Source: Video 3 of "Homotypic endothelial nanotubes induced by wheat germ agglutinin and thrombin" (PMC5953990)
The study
The authors culture human umbilical vein endothelial cells (HUVECs) and ask what triggers tunnelling nanotubes (TNTs), thin membrane extensions joining one cell to another, and whether signals can pass between cells along them.

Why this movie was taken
It is one of three live calcium recordings in which a single cell is mechanically stimulated with a polished glass pipette mounted on a microinjection system. HUVECs are loaded with Fluo-4, a dye that gets brighter when intracellular calcium rises. The layout is not labelled; from the methods and the look of the frames, left is bright field (the pipette is the dark wedge entering from the top) and right is Fluo-4 fluorescence of the same field in greyscale. The methods say both images were captured every 2 s; there are 93 frames, with no printed clock or scale bar. Any drug treatment of these cells, and the exact frame of stimulation, are not stated.

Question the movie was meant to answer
When one cell is stimulated with the pipette, does calcium change in it and in other cells in the field, connected or unconnected, and when and where?

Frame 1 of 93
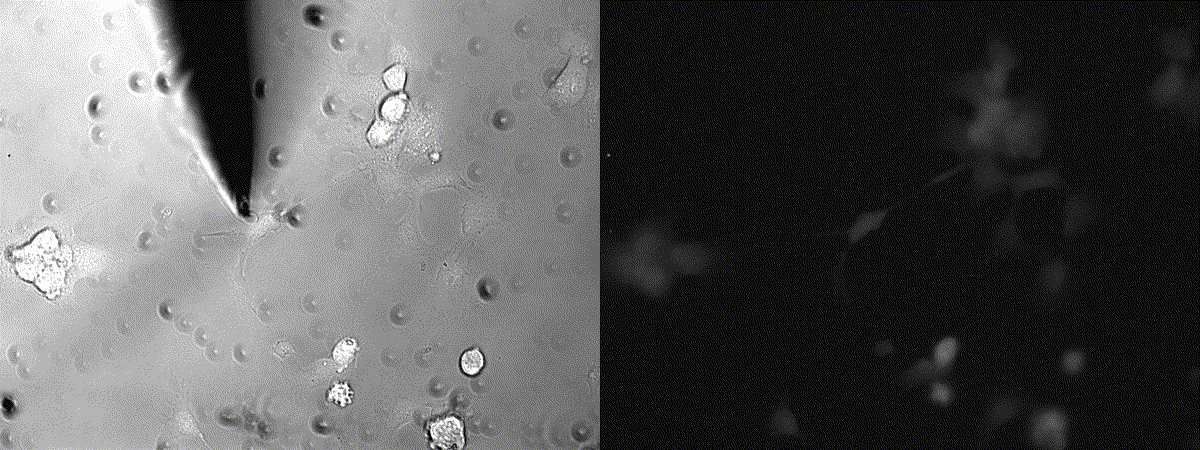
The endothelial cells are at rest, with cytosolic calcium held low by pumps that export it or load it into the ER. Fluo-4 accordingly gives only a weak, steady-looking glow in most cells, though one frame cannot rule out slow activity. A few rounded cells are brighter, but they are thick and perhaps loosely attached or stressed, so more dye in the light path could explain this without higher calcium.

The pipette tip sits at the edge of a small, spindle-shaped cell, the likely target, which has not visibly responded. This cell sends a long, thin process toward the cell cluster up and to its right. A fainter thread runs from its opposite end to a cell at the edge of the left-hand cluster, and a shorter, broader process extends downward. All three carry Fluo-4 and so contain cytoplasm, but which cell owns the left thread, and whether any of them is open to another cell, coupled by gap junctions or merely touching it, cannot be judged here.

In endothelium generally, poking a cell admits calcium through mechanosensitive channels or a membrane tear, and IP3 can release more from the ER. The signal can then pass to neighbours through junctions or thin bridges, or by released ATP acting on purinergic receptors. A response that follows the processes would favour contact; one ordered by distance, including isolated cells, would favour a diffusing messenger.

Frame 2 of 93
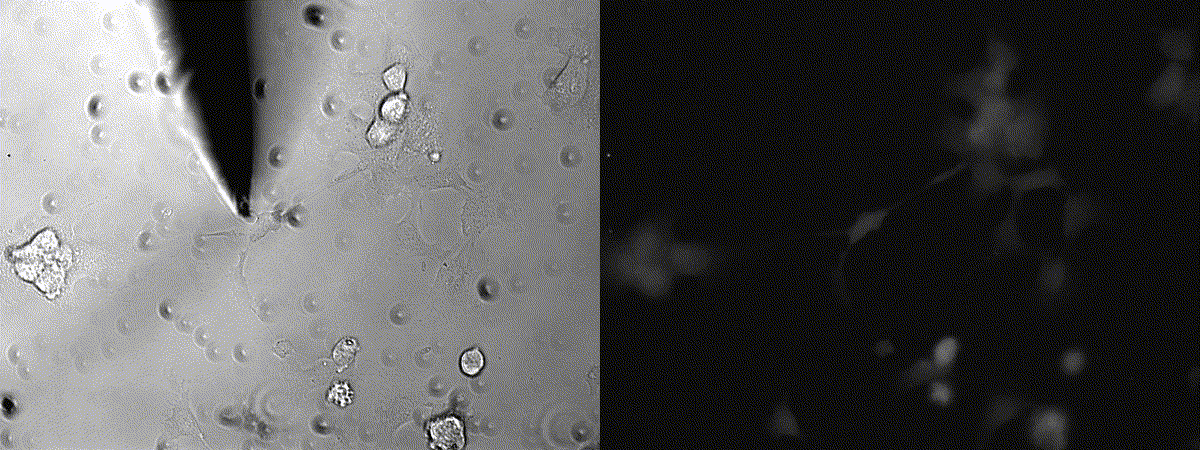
The endothelial cells remain at rest over these 2 s. Fluo-4 in the spindle-shaped cell under the pipette, in its long process and in the clustered and isolated cells is as weak as before, with no rise that stands out from frame-to-frame flicker. Calcium export and ER uptake are therefore probably still holding cytosolic calcium low, and any contact with the tip has not yet produced a detectable calcium signal. The cell bodies look flatter and more granular in bright field, but this happens across the whole field at once and fits a small focus change rather than cells shrinking or rounding.

The target cell keeps its shape and its processes, so nothing suggests that it has been torn or pulled loose. Two matching frames make a short baseline: they argue against a fast calcium transient already under way, but cannot exclude slow spontaneous oscillations, which endothelial cells can show.

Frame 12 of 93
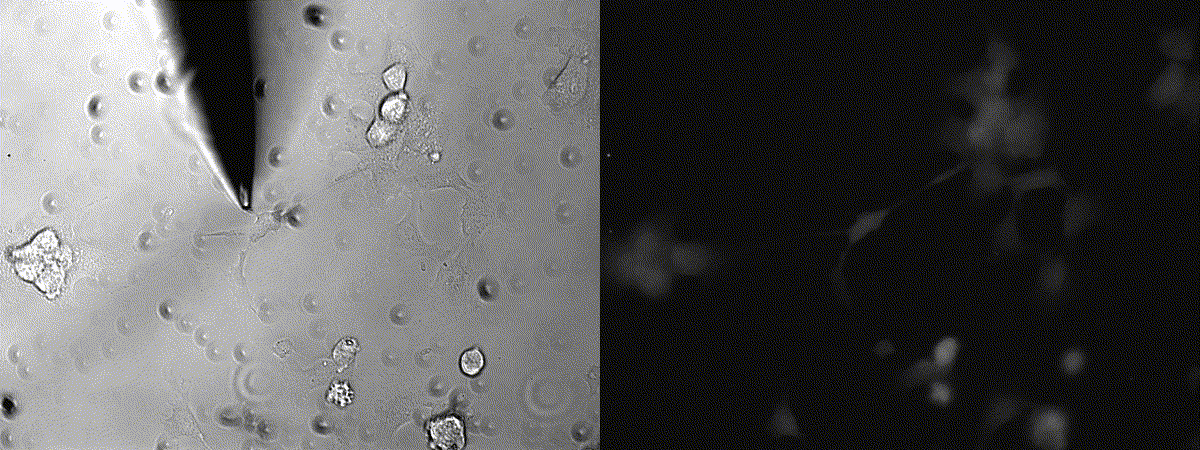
The endothelial cells stay at rest for about another 20 s, even though the pipette moves beside the target. Between frames 7 and 8 the tip sharpens and shifts slightly, so it was probably being brought toward the cell's plane. Fluo-4 stays weak and unchanged in the spindle-shaped cell, its processes, the clusters and the isolated cells. The target's outline and processes also hold, with no sign of denting or tearing. In bright field the lower process continues as a very thin thread to a small, seemingly isolated cell, which in turn sends a fine process toward a rounded cell beyond it, so these two may not be unconnected.

Pipette movement, and any small fluid flow it causes, therefore has not triggered a detectable calcium rise. Either the tip has not yet pressed on the membrane, or any touch has been too light to open enough mechanosensitive channels. There is also no sign of released ATP acting on neighbours, since that should raise their calcium through purinergic receptors. The longer baseline makes frequent spontaneous transients unlikely, although oscillations spaced by more than about 20 s could still be missed.

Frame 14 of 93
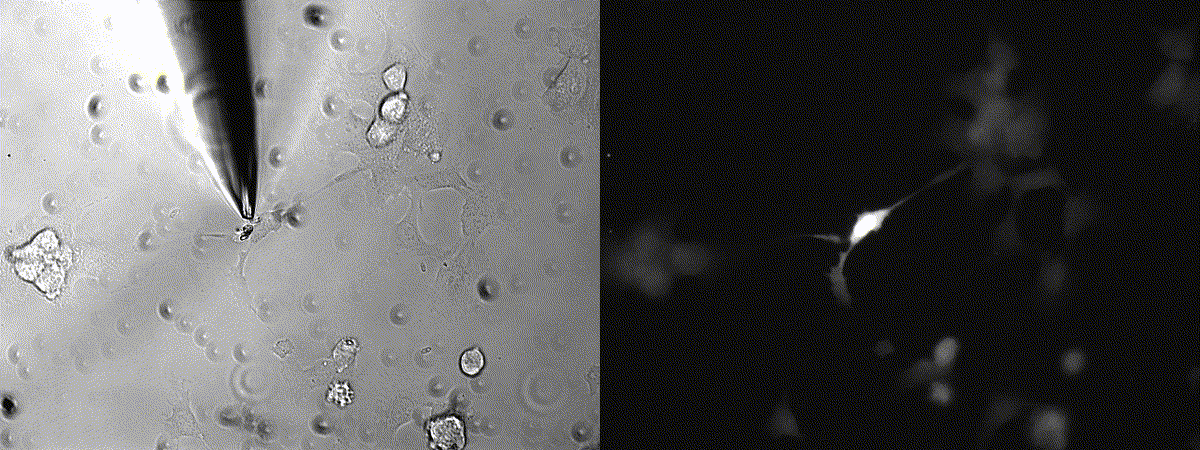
The pipette has now stimulated the target endothelial cell, and its calcium rises steeply. By frame 13 the tip has pushed down where the left thread meets the cell's edge, and within that 2 s interval Fluo-4 in the cell body jumps from weak to saturated, so the true peak is hidden. In HUVECs vibrated through their substrate, entry through stretch-activated channels is followed by IP3-driven ER release (PMC3203865); the same probably happens here, perhaps with entry through a small membrane tear. The retained dye argues against gross rupture. By frame 14 the tip has drawn back slightly, leaving a refractile clump, perhaps debris or damaged cell material.

The rise then spreads outward through the cell. At frame 13 the body and the nearest part of the lower process are bright; 2 s later the signal fills the lower process to its broad end but has covered only about the first third of the long process, whose far part is still at rest. Diffusion or regenerative release could carry it. The left thread's near end is bright as early as the target itself, but it has been pushed aside and a darker gap now separates it from the body, so the pipette may have stimulated it directly. The clusters and isolated cells remain at baseline, so transfer between cells, by contact or by ATP, is not yet detectable.

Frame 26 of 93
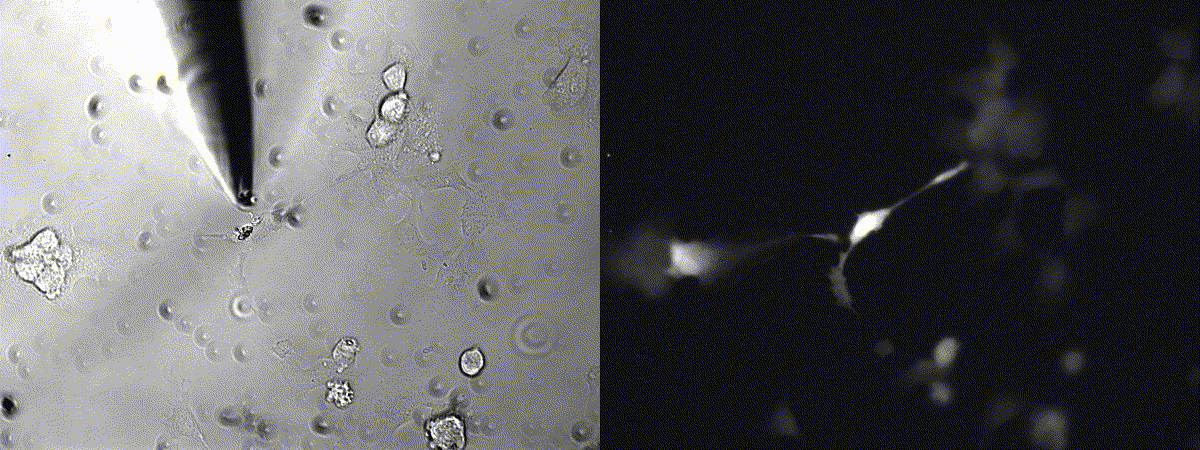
The calcium response now spreads beyond the target, and four other endothelial cells begin to rise. Along the long process the signal reaches the tip by frames 16 to 17, about 6 to 8 s after stimulation. Along the left thread it advances too: the tapered near end of a cell at the edge of the left-hand cluster brightens by frame 18, and its body jumps by frame 20, about 14 s after stimulation, reaching about five times its resting Fluo-4 signal. The abrupt, late jump probably reflects local IP3-driven ER release rather than calcium diffusing all the way.

The cell facing the long process's tip starts at about the same time, around frames 20 to 22, but climbs slowly, to nearly 1.5 times rest by frame 26. Below the target, the small cell at the end of the lower thread and the rounded cell beyond it also begin to rise, both around frame 22, reaching about 1.2 and 1.3 times rest. The spread cell touching the rounded one, the left responder's neighbours and most other cells stay near baseline. Distance alone therefore explains the pattern poorly, but these two cells rise together rather than one after the other, which could mean a messenger such as ATP reaching both, if their receptors are more sensitive.

The gap beside the clump still separates the left thread's bright end from the target, so direct stimulation of the responder's own process remains possible. The target stays saturated, suggesting continued entry or slow clearance.

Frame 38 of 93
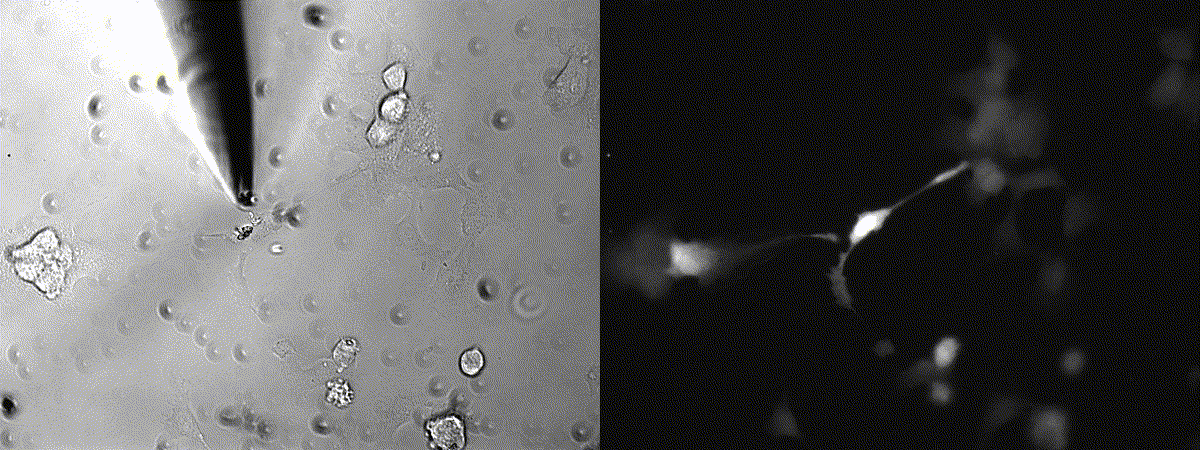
Calcium in the endothelial cell facing the tip of the long process, already creeping up, now climbs faster. Its Fluo-4 goes from about 1.5 to 3 times rest between frames 26 and 38, passing half of its eventual rise near frame 37, about 48 s after stimulation, while its cluster neighbours change by only a few per cent. The process tip had been bright for some 40 s by then, so the slow step probably lies at the contact or in the cell itself: a little calcium or IP3 might leak through a narrow opening or a few gap junctions until ER release builds up. ATP released locally at the tip remains possible.

Below the target, the rounded cell keeps rising to more than 1.6 times rest, and the small cell at the end of the lower thread levels off at nearly 1.4 times rest. The spread cell touching the rounded one, the blebbed cell below it and other isolated cells stay flat. The small cell is joined to the target by the thread, but a continuous path to the rounded cell is not resolved, so a diffusing messenger acting on sensitive cells cannot be dismissed.

The target's body remains saturated while its lower process begins to fade, and the left-hand responder dims slightly, suggesting that clearance is beginning to outpace release or entry.

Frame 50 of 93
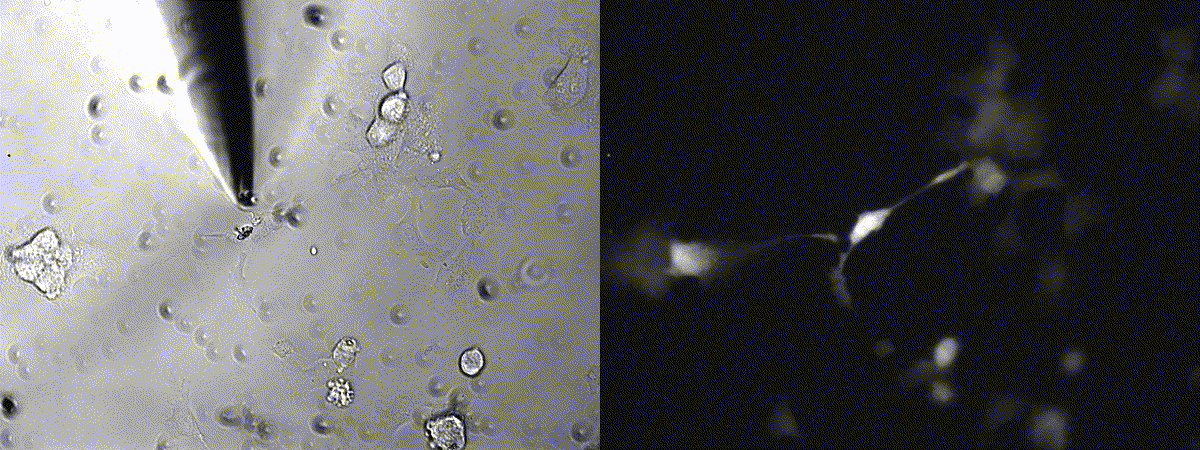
The endothelial cell at the tip of the long process raises its calcium strongly further, then levels off. Its Fluo-4 climbs from about 3 to 4.5 times rest and is level from about frames 46 to 48. It is dimmer than the left-hand responder, but it started dimmer, and its relative rise is nearly as large. The cell thus responds fully but slowly, with release or entry finally balanced by clearance; a brief spontaneous spike is unlikely. Its neighbours change by only a few per cent up to about a tenth, so any coupling onward within the cluster is weak.

The rounded cell below the target peaks near frame 40, at about 1.7 times rest, and starts to decline, while the small cell at the end of the lower thread stays about a third above rest. The cells beside them remain quiet. These two do not share a time course, so the glow of one is not light scattered from the other.

The left-hand responder keeps dimming very gradually. The target's lower process fades and the saturated part of its body has shrunk by about a third by frame 50, roughly 75 s after stimulation, so its recovery has begun, with continued entry or impaired clearance keeping it slow. Contact along processes and local ATP release still cannot be separated.

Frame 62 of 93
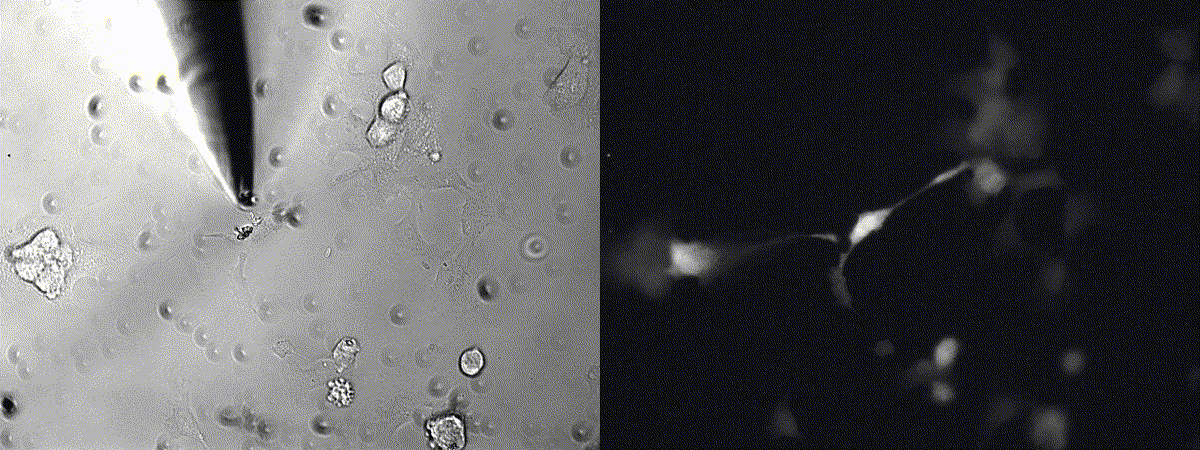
The target endothelial cell is coming down from its calcium peak, and no further cell joins the response. Fluo-4 fades in its long and lower processes, and the saturated part of its body shrinks almost to nothing by frame 62, almost 100 s after stimulation. Export and ER uptake are probably outpacing entry, with thin processes clearing readily because they have much membrane for little volume. Slow dye leakage through a damaged membrane could also dim the cell, but general bleaching fits less well because the unstimulated cells keep their brightness.

The left thread's near end, beside the pipette, does not fade with the target: it stays level while the target's body and lower process fall. This suggests that the two are no longer in free exchange, as expected if the thread belongs to the left-hand responder, which also holds nearly level.

The cell at the long process's tip holds its large rise while that process fades, so its own release or entry may now sustain it. The rounded cell below the target continues to recover, to about 1.4 times rest, and the small cell stays about 1.3 times rest. Their immediate neighbours and other isolated cells remain quiet, so there is still no sign of a wave spreading evenly through the field.

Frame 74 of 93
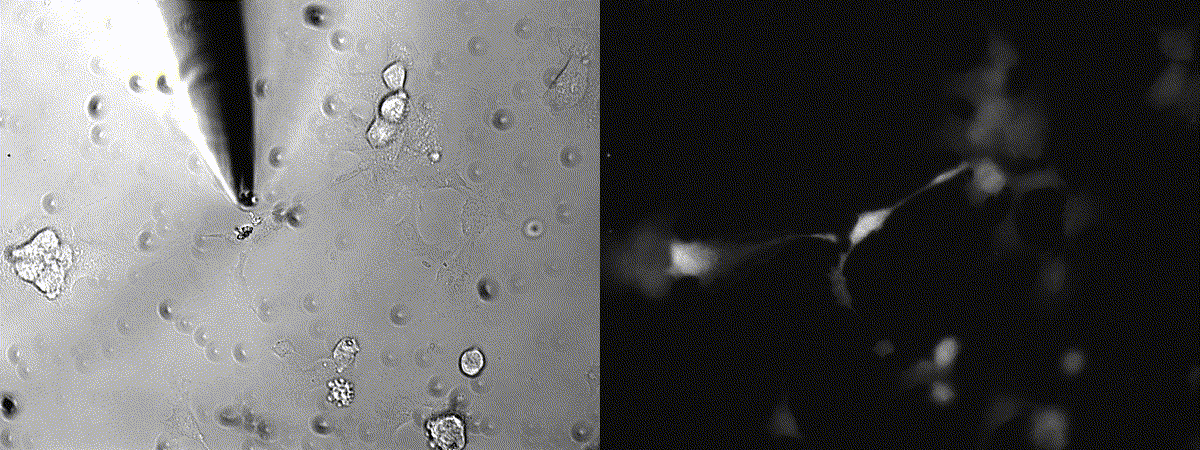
The target endothelial cell keeps recovering slowly, and the response still involves the same five cells about 2 min after stimulation. Its body drops out of saturation around frame 67, so its fading can now be followed, and its lower process dims a little further. Pumps are therefore probably removing calcium somewhat faster than it enters. The decline is far slower than the rise, which took one or two frames, so some entry through a lingering membrane injury or store-operated channels is likely, though impaired clearance or slow dye loss would look similar. The body's greater thickness exaggerates its brightness over the processes, so this contrast alone does not show a calcium gradient.

The left-hand responder holds steady at nearly five times rest, with release or entry matching clearance. The cell at the long process's tip starts to dim, by about a tenth, so its clearance now slightly exceeds release or entry. The rounded cell below the target has lost more than half of its rise, while the small cell at the end of the lower thread stays about 1.3 times rest. The remaining cells stay quiet. The absence of late recruitment argues against a messenger that keeps spreading, but does not exclude an early, short-range pulse of ATP.

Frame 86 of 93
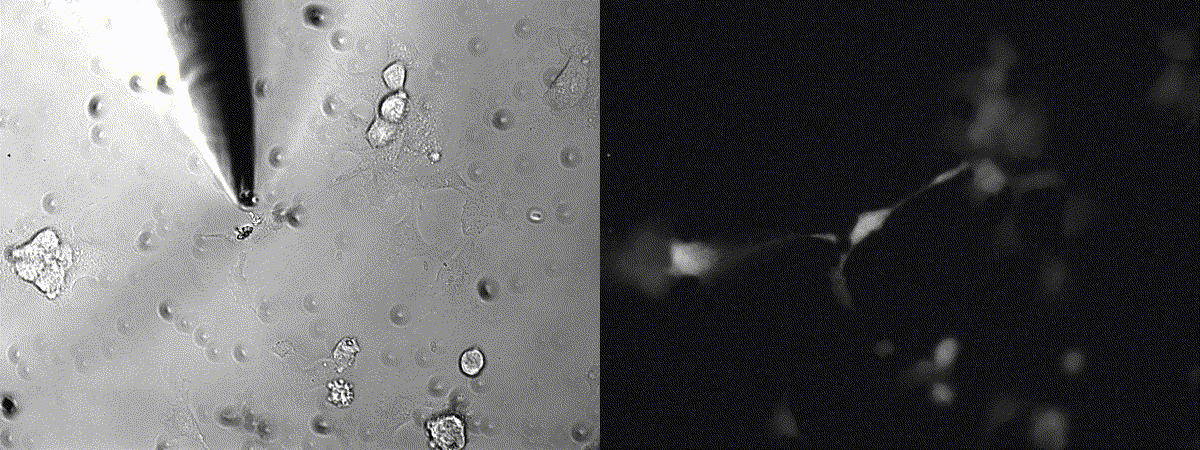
The target endothelial cell continues its slow recovery, and no new cell has joined the response almost 2.5 min after stimulation. Fluo-4 fades slightly further in its body and processes, so clearance probably still only just exceeds entry. The body keeps its shape and stays about four times brighter than at rest, which argues against rapid loss of dye or collapse, although a slow leak through a small injury remains possible.

The cell at the long process's tip is now clearly recovering, falling from about 4.0 to 3.4 times rest, more than the small flicker that all cells share in these late frames. Its release or entry is weakening while the target also recovers, which does not show that one drives the other. The left-hand responder declines only slightly.

The rounded cell below the target is almost back to rest, at about 1.1 times its starting level, so it has given a single transient lasting about 2 min. Its immediate neighbours and other isolated cells remain quiet. The response is therefore selective rather than ordered by distance, but it does not reveal whether contacts are open-ended, gap-junctional or acting through very local ATP.

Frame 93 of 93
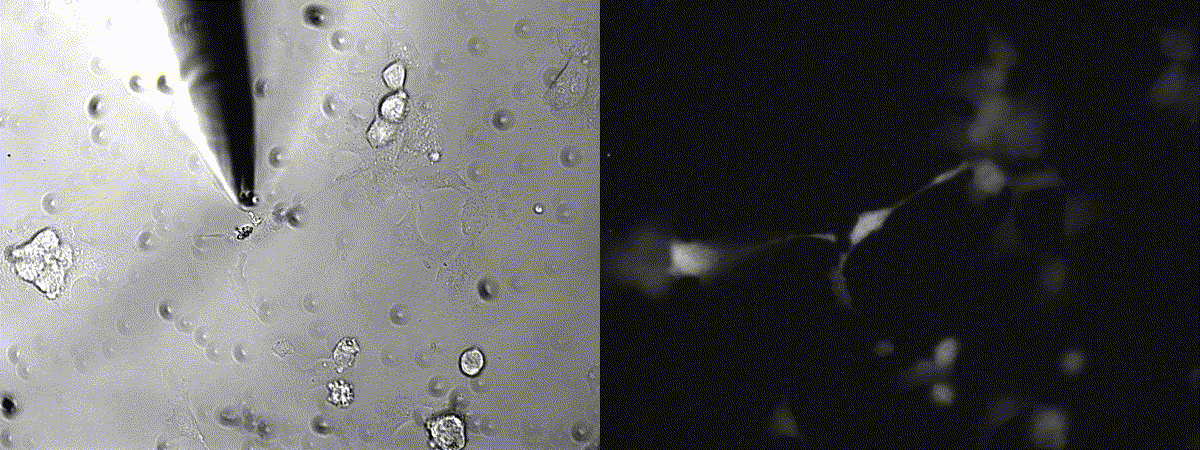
The target and the two process-end endothelial cells in the clusters still hold raised calcium at the end of the recording, about 160 s after stimulation, with little further decline over these last 14 s. The target's body ends about four times above its resting Fluo-4, the left-hand responder at more than four times and the cell at the long process's tip at a little over three times, about a third of its rise now lost. Release or entry therefore still almost matches clearance in each. The rounded cell below the target is essentially back to rest, whereas the small cell at the end of the lower thread is still raised and has even brightened slightly.

The left thread stays bright at its end beside the pipette although the target has faded. This could mean continued local calcium entry where it was disturbed, and it fits a process belonging to the left-hand responder. The dark gap separating that end from the target persists under the clump, so continuity remains unproven.

Overall, calcium rose first in the poked cell. Within about 14 to 18 s it then rose in the left-hand cell, the cell at the long process's tip, the small cell and the rounded cell, abruptly in the first and gradually in the rest. Most other cells stayed quiet. This favours signalling along processes or at their contacts, but the rounded cell has no proven contact, so a diffusing messenger is not excluded and open-ended nanotubes are not shown.

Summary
Resting endothelial cells keep cytosolic calcium low by export and ER uptake, and Fluo-4 stays weak for the first 22 s. The pipette then pushes where a left-hand thread meets the spindle-shaped target, and by frame 13 (24 s) calcium in its body rises enough to saturate the signal, probably by entry through stretch-activated channels or a small tear, amplified by ER release as in other HUVEC work (PMC3203865). The rise fills the lower process by frame 14 and reaches the long process's tip by frames 16 to 17 (30 to 32 s).

Calcium also rises along the left thread: the near end of a cell in the left-hand cluster brightens by frame 18, and its body jumps by frame 20 (38 s) to about five times rest. The right-hand cell at the long process's tip starts around frames 20 to 22 (38 to 42 s), reaches half its rise near frame 37 (72 s) and levels off at 4.5 times rest by frames 46 to 48. Below the target, a small cell and a rounded cell both start near frame 22 (42 s); the rounded one peaks near frame 40 (78 s) at 1.7 times rest and is back to rest by the end (184 s). The target leaves saturation around frame 67 and fades slowly; it, the left and right cells and the small cell are still raised at the end.

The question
Calcium changes in the stimulated cell and in four others. The left and right cells lie at the ends of dye-filled processes, and the small cell at the end of a thin thread from the target's lower process. The rounded cell lies beyond the small one, which sends a fine process toward it, but a continuous path is not resolved. All four start about 14 to 18 s after stimulation. The spread cell touching the rounded one, which is no farther from the pipette, stays flat, as do most other isolated cells and cluster neighbours.

The movie answers when and where clearly (frames 12 to 48), but connected versus unconnected only partly. The left thread was touched by the pipette and then lies across a dark gap from the target, and it stays bright while the target fades, so it may belong to the responder. The rounded cell may be a response without contact. Open nanotubes, gap junctions and local ATP release cannot be separated, and this is one recording without a visible control.

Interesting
The two main responders begin almost together and reach similar relative rises, but the left jumps within two to four seconds while the right takes nearly a minute, although the long process's tip was bright by frame 17. The right contact may pass little messenger, or the left thread may have been poked directly. The timing is fairly certain, the cause is not. Membrane labels in different colours, cutting each process, and gap-junction blockers or apyrase would test this.

The rounded cell and the small cell rise in the same frame, although the small one is nearer and on the thread. A serial relay would probably show a delay, so released ATP acting on sensitive cells is a real alternative; a coincidental transient in the rounded cell is also possible. The rises are certain, the route a guess. Suramin or apyrase would test ATP; in neuron-astrocyte cultures calcium signals still passed along nanotubes with purinergic receptors blocked (PMC3469499).

Calcium stays raised for minutes without visible oscillation in the target and the left and right responders, but the rounded cell recovers fully. Store-operated entry or slow clearance could sustain the plateaus. The plateaus are clear, their source a guess. Removing external calcium or blocking Orai channels after the rise would test entry, and a ratiometric dye would exclude dye loss.

